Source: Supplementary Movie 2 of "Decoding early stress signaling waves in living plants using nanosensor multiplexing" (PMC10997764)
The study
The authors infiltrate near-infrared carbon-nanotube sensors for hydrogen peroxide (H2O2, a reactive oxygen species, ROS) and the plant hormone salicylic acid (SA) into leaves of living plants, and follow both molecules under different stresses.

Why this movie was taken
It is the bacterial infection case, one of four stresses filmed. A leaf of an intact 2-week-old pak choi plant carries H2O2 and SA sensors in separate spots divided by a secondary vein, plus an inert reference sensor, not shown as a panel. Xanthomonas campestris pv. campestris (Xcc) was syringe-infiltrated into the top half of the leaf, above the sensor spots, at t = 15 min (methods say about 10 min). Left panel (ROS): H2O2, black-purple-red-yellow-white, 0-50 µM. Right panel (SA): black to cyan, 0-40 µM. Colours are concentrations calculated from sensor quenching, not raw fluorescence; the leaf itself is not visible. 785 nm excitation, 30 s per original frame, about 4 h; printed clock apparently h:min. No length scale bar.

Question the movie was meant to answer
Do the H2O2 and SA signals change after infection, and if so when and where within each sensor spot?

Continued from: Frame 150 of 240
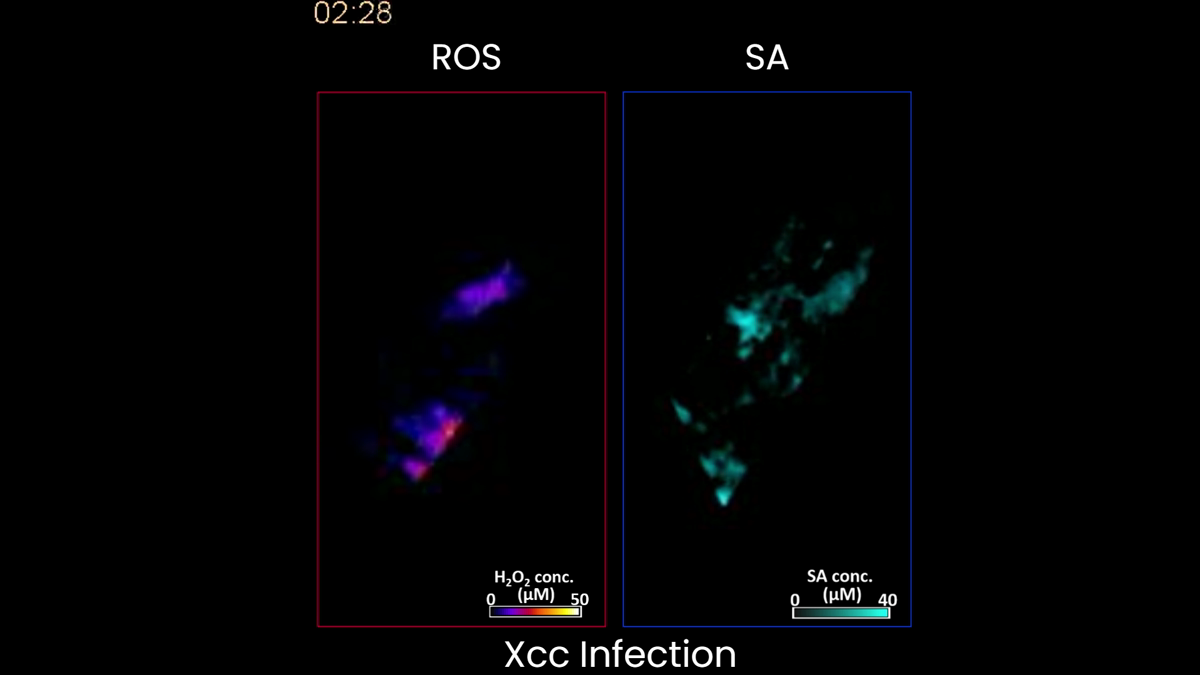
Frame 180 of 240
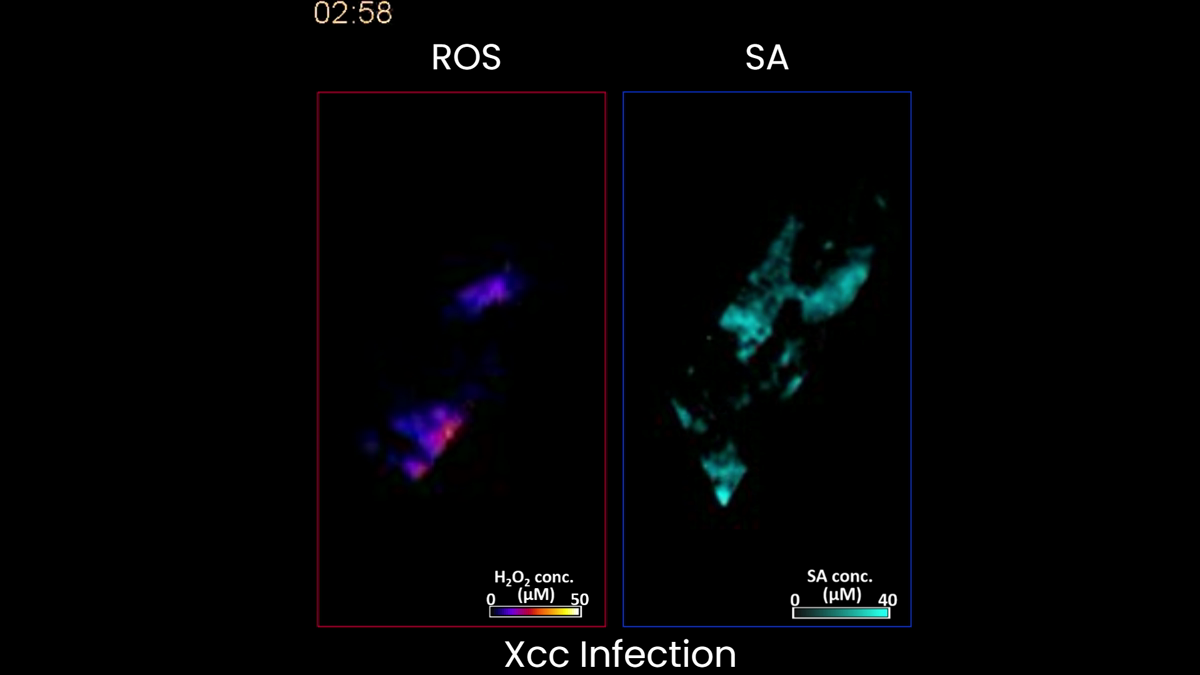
The leaf enters a second phase of SA accumulation, about 135-165 minutes after inoculation, without a new H2O2 burst. Total SA nearly doubles, and most of that gain comes quickly, around 02:34-02:37, in the main core, side patch and far end together. Afterwards the faded strip reaching toward the infected tissue fills in again, most clearly by 02:49-02:58, and the side patch strengthens further. So the plateau I described was a pause rather than a lasting balance. Cells have probably raised SA synthesis above conversion, perhaps through positive feedback, which in Arabidopsis involves EDS1 and PAD4 (PMC4260477), or continued sensing of Xcc. The sudden, spot-wide start also fits a shift in the SA sensor's baseline or fluid redistribution, although the gain is kept. The core broadens without a lasting gain in its peak, while a patch toward the middle rises until about 02:49 and then shrinks. The far-end foci gain about a third to a half, so the rise is not confined to tissue nearer the bacteria.

H2O2 is nearly steady, at about 10 µM nearer the bacteria and a little under 20 µM at the far margin. SA therefore does not need a simultaneous large H2O2 rise, although an earlier priming role remains possible.

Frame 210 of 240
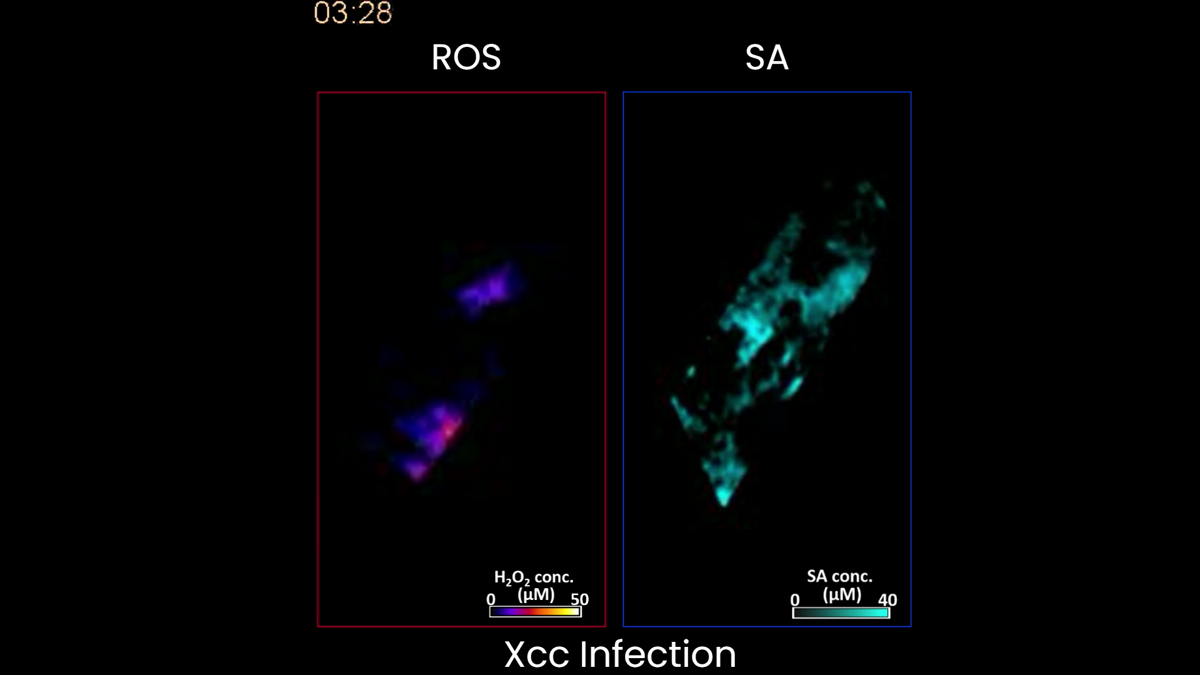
The leaf is holding SA high and extending it, about 165-195 minutes after inoculation, while H2O2 stays low. The largest lasting gains are in the half nearer the bacteria: the side patch rises by nearly half, and the main core extends toward the middle, where the tissue beside it about doubles its signal. Faint foci between the main core and the far end link into a weak, wavering chain, first near 03:04 and more lastingly from about 03:20, and tissue at the edge nearest the bacteria gains new low patches, clearest by 03:23-03:28. Cells between established foci are probably joining the response through continued SA synthesis or SA moving from neighbours, though uneven sensor loading could hide a more uniform rise.

The main core strengthens by 03:04, weakens by 03:19 and recovers by 03:23. Much of the SA map dims and recovers with it while H2O2 does not, so leaf movement or normalisation of the SA signal may explain that swing better than metabolism. The far-end foci gain little lasting signal.

H2O2 remains near 10 µM nearer the bacteria and a little under 20 µM at the far margin, with no second burst by 03:28; SA is being maintained without one here.

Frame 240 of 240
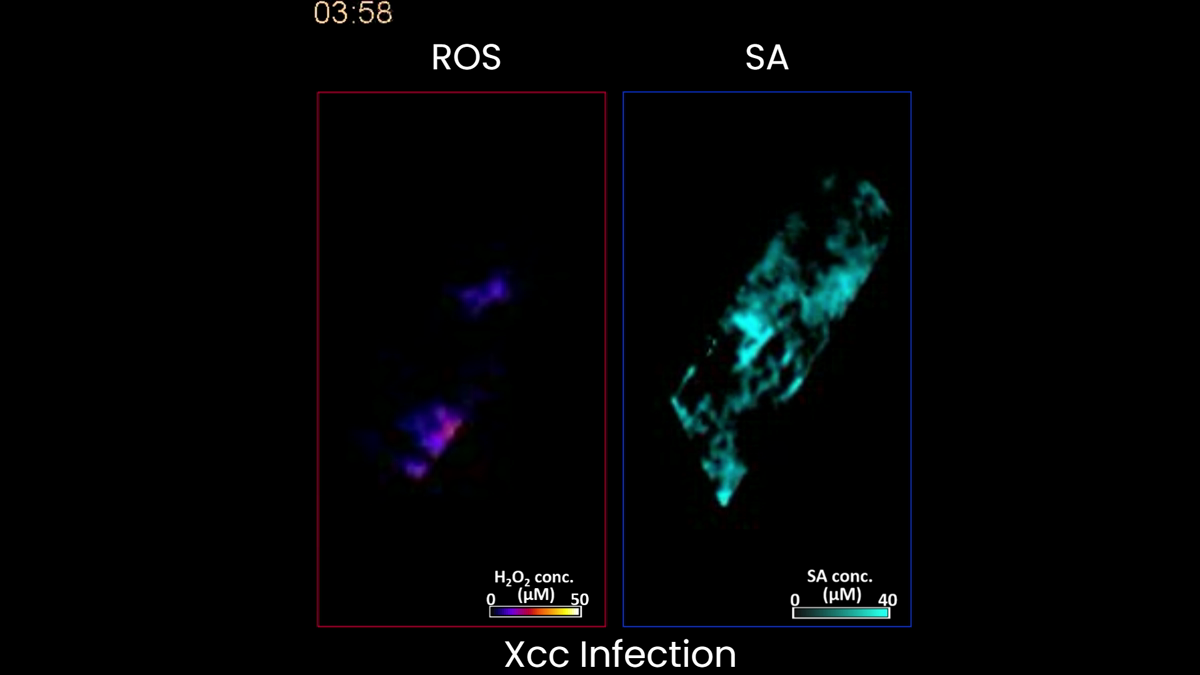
The leaf ends the movie with SA still rising and spreading while its H2O2 tail fades, about 195-225 minutes after inoculation. Total SA grows by nearly half over this interval. The main SA core widens and parts of it reach the top of the scale from about 03:33, so any further rise there is hidden. Toward the bacteria, low patches fill in and broaden, and the weak chain now joins the far-end tissue. More cells are probably synthesising SA or receiving it from neighbours. Thin lines appearing along the spot's margins from about 03:38 may instead be edge artefacts of slight leaf movement.

H2O2 slips below 10 µM nearer the bacteria and to about 15 µM at the far margin, with no second burst, so scavenging probably still slightly exceeds production.

Overall, an early, transient H2O2 burst precedes a sustained SA rise, both strongly patchy within their spots. That order fits defence signalling but does not show that H2O2 triggers SA. The study's wounding leaf, without bacteria, also shows an early H2O2 burst, but a shorter one, and far less SA, so the onset alone does not mark Xcc, while the long burst and strong SA are not typical of wounding there. Without a mock injection, Xcc recognition still cannot be separated from infiltration stress.

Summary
Leaf cells that sense bacteria typically make H2O2 within minutes through plasma-membrane oxidases such as RBOHD. Peroxidases and catalase remove it, while the SA pathway is induced more slowly to support defence genes. Here, H2O2 appeared between 00:17 and 00:19, minutes after inoculation, and reached about 80% of its height by 00:25, peaking near 00:46 with hotspots at 40-50 µM. It fell in the middle and nearer the bacteria from about 00:49, while the far end kept climbing until about 01:03 and dropped from about 01:08, leaving roughly 10-20 µM by 02:28 and a weaker residue at 03:58. The cells probably reduced production while scavenging continued.

SA flickered from about 00:10, before inoculation, faded by about 00:37-00:43, then rose steadily from about 00:55-01:05. It was strong in the half nearer the bacteria by 01:28, peaked at about 01:37, lost roughly a quarter and paused, and rose again from about 02:34, at both ends of the spot, to its broadest extent at 03:58. SA thus built up as H2O2 declined, which fits a relay from fast to slow defence signals but does not show causation.

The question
Both signals change after infection, and the movie answers when and where fairly clearly, but only partly whether infection is the cause. Frames 20-23 show the H2O2 burst starting within minutes, strongest at the far end and in one hotspot nearer the bacteria; frames 53-150 show it declining, first away from the far end. Frames 55-90 show SA's first sustained rise, mainly in the half nearer the bacteria, and frames 155-240 its later spread, including the far end. The study's other movies help a little: the wounded leaf, without bacteria, also has an early H2O2 burst, so onset is not specific, but there the burst falls to half its peak by about 00:43, against 01:10 here, and SA stays far weaker. SA also rises broadly under high light and heat, so a strong SA rise is not specific to Xcc either. These are single leaves with different sensor spots. Without a mock injection, reference panel or sensor-loading map here, infiltration stress, leaf movement and uneven sensor loading remain possible contributors. Saturated scales also hide peak values.

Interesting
1. The highest, longest-lasting H2O2 lay farthest from the inoculated half, and its hotspots stayed put; the far end still climbed while tissue nearer the bacteria was declining. Cells there may receive a fast relay and respond strongly or scavenge weakly. The pattern is clear, its cause uncertain, since an edge artefact or uneven loading could produce it. Reference-sensor maps, mock injection and inoculating the opposite half would test this.

2. SA rose in two phases, separated by a partial retreat and pause, with no second H2O2 burst. Positive feedback or renewed sensing of Xcc could drive the second phase, but it began within a few minutes across the whole spot, so a shift in sensor baseline is also possible. I am moderately confident in the two phases, less in the mechanism. SA-synthesis inhibitors or mutants, effector-delivery mutants of Xcc, reference-sensor traces and longer recordings would help.

3. Weak SA foci appeared by 00:10, before the stated inoculation, then pulsed and faded by about 00:37-00:43. Their early start rules out Xcc as the trigger of the first ones if the stated time is right, and similar specks precede the stress in the light and heat movies. Later swings also affect separate parts of the SA spot together but not H2O2, which points to movement, fluid or normalisation of the SA signal. Buffer injection, SA-insensitive sensors and mass spectrometry of free SA and its glucosides could distinguish these from real release of stored SA.

